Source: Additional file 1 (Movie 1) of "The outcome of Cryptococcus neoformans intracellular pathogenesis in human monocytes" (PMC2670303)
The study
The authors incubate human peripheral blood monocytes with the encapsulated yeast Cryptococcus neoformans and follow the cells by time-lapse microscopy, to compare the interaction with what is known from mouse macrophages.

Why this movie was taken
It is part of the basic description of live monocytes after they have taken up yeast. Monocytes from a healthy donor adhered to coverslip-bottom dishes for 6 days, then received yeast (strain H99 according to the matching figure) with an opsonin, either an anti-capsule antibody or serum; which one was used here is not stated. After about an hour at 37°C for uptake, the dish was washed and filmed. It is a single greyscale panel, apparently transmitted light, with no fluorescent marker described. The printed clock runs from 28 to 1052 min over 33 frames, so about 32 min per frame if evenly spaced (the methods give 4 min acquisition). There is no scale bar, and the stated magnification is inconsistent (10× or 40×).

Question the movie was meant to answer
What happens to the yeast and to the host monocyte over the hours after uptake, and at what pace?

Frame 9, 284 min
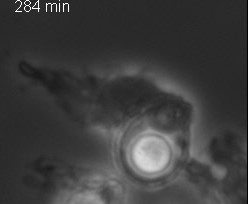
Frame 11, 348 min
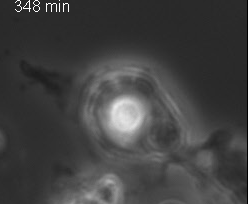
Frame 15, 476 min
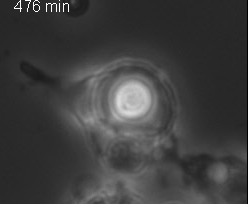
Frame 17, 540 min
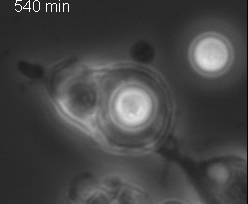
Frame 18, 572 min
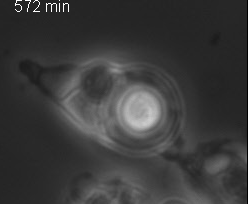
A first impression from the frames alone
The probable nucleus travels most of a turn around the phagosome in one overall direction, then stays in the anchored taper once budding begins. SEEN: the bright-centred or granular body lies on the cell-body side of the yeast at 252 min, beside it at 284-316, on the opposite side at 380-444, past that at 476-508, and on the anchored-process side by 540-572 min. Joined together these positions make most of one turn in the same rotational sense, with a near-pause at 380-444. From 636 min it only shifts back and forth within the cytoplasm facing the anchor. The notes describe single steps but not a circuit. KNOWN: nuclei are moved by microtubule motors and actomyosin, and large cargo displaces them. INFERENCE: the nucleus may be actively carried or rolled around a slippery spherical phagosome until the enlarged cargo and thin cytoplasmic shell trap it. Part of the 316-380 step is movement of the yeast itself, so the whole cell contents may turn. The body is assumed to be the same one throughout.

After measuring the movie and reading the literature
Cell's probable nucleus circles the swallowed yeast
In one human immune cell, the body that is probably its nucleus ended up most of a turn around the swallowed yeast in about five hours, but much of the first half was the yeast itself moving, and one cell filmed every 32 minutes cannot show that the turn had a preferred direction or what drove it.

What cannot be tested comes first: there is one cell, no nuclear label, and 32 min sampling of a 4 min recording. The second movie has no followable nucleus. Identity of the body as the nucleus, a preferred direction and any motor are therefore unproven.

A monocyte that swallows a large encapsulated yeast must fit its nucleus beside the cargo. In this cell the probable nucleus does change sides almost completely. Relative to the yeast centre it goes clockwise by a net 305 deg (287-324) from 252 to 572 min, with a pause at 380-444 min. An unseeded dark-blob search ranks the same body first in 7 of 9 frames from 316 to 572 min and second in the others. Before 380 min identity is weaker: the look changes from bright-centred to granular and one frame is defocused with a competing spot. Counting from 380 min, 137 deg remains (117-155).

The circuit is two events. From 284 to 380 min the cell rounds and the yeast moves 19-30 px per frame; yeast motion alone gives more than half of each angular step. From 444 to 572 min the yeast centre is almost still and the body travels about 147 deg to the anchor side. Only this is nuclear travel in a plain sense.

A preferred sense is not established. Random signs on the same steps give p = 0.008 for the whole run but 0.125 for the secure part; steps are correlated, and the pattern was picked after viewing. The body then runs back 61 deg. While it does, the mother-bud axis turns clockwise, so cargo and nucleus are not locked at that stage. Budding as the cause of the stop is unsupported, because the body reached the anchor side before the bud appeared.

Geometry offers a plain account. At 380-476 min the shell over the top and upper right is too thin for the body, while the anchor side is wider, so the route taken was the easier one. But the anchor side had been wide for about 100 min before the body moved there, and the outline bulges along with it, so the room may follow the nucleus. I commit to repositioning along the open path at 55%, cause untested.

The paper prints the frames in Figure 1 without comment on the nucleus; Figures 2-4 do not bear on it. Nuclear rotation and shuttling are known in other cells. What is left is one described case of a probable nucleus passing round a phagosome.

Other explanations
(1) Active carriage in a preferred sense: about 12%. Tests it needs (4 min frames, nuclear dye, inhibitors, more cells) cannot be run here. For: 8 of 10 steps forward, two about nil. Against: sign-flip null p 0.008 for f8-18 but 0.03 for f10-18, 0.06 for f11-18, 0.125 for f12-18; chosen after viewing; steps correlated (lag-1 0.46); yeast supplies part; reverses 61 deg straight after. (2) Whole contents turn as one: about 13%. For: f9-12 yeast and body both shift. Against: the yeast centre is still at f14-18, though its spin cannot be read before budding; once budded, the mother-bud axis goes 124 to 152 deg clockwise at f20-22 while the body goes back from 281 to 242, so not locked then. (Over f20-26 the axis goes 124 to 176, not smoothly: 152 to 143 at f22-23.) (3) Different bodies joined, or motion over or under the yeast: about 20% for the part before f12, low after. For: bright-centred at f5-8, dark granular from f11; f11 defocused with a stronger dark spot at (142,88) than the chosen (164,133); 32 min gaps; no nuclear dye at all. Against: one round body of similar size at f12-18.

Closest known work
Nearest: PMC12387757 (opened at passages): nuclei and cytoplasm of single Caco-2 cells rotate clockwise at about 50 deg/h for over 8 h, through actomyosin. Same: large one-way intracellular rotation of similar pace (here 147 deg in 128 min, about 69 deg/h). Differs: there the nucleus spins, in many spread cells; here a body travels round a phagosome in one cell, then reverses. PMC3972233 (opened at passages): nuclei oscillate in confined glioma cells by dynein or actomyosin; same: far travel and shuttling; differs: no phagosome. PMC9512794 (opened at passages): phagosomes translate and rotate along microtubules; differs: follows cargo, not nucleus. PMC2920849 and PMC1988836 (opened by word search): Cryptococcus in macrophages, no passage on nuclear circling. PMC10907354 and PMC7563411 (abstracts only): host nucleus pressed into a crescent by a large vacuole, static. Left as new: only the description of a probable nucleus passing round one phagosome, in one cell.

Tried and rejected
Automatic tracking of the body before f10 and at f22-23 failed. Yeast ring fits at f1-3 and f6-7 caught the wrong ring; only f8 on is used. Radial profiles gave no clean phagosome size, so no claim of growth. Yeast spin before budding has no landmark. Trapping by budding is not supported: the body reached the anchor side before the first visible bud, whose onset is hidden by blank f19. "Nucleus goes to the roomiest cytoplasm" was tested with the outline and only partly held: room was there before the body came. That edge finder has errors (one point at f17 lands on a passing yeast, inner ridges picked at some anchor-side angles) and does not cover the bottom. No duplicate frames; drift small.

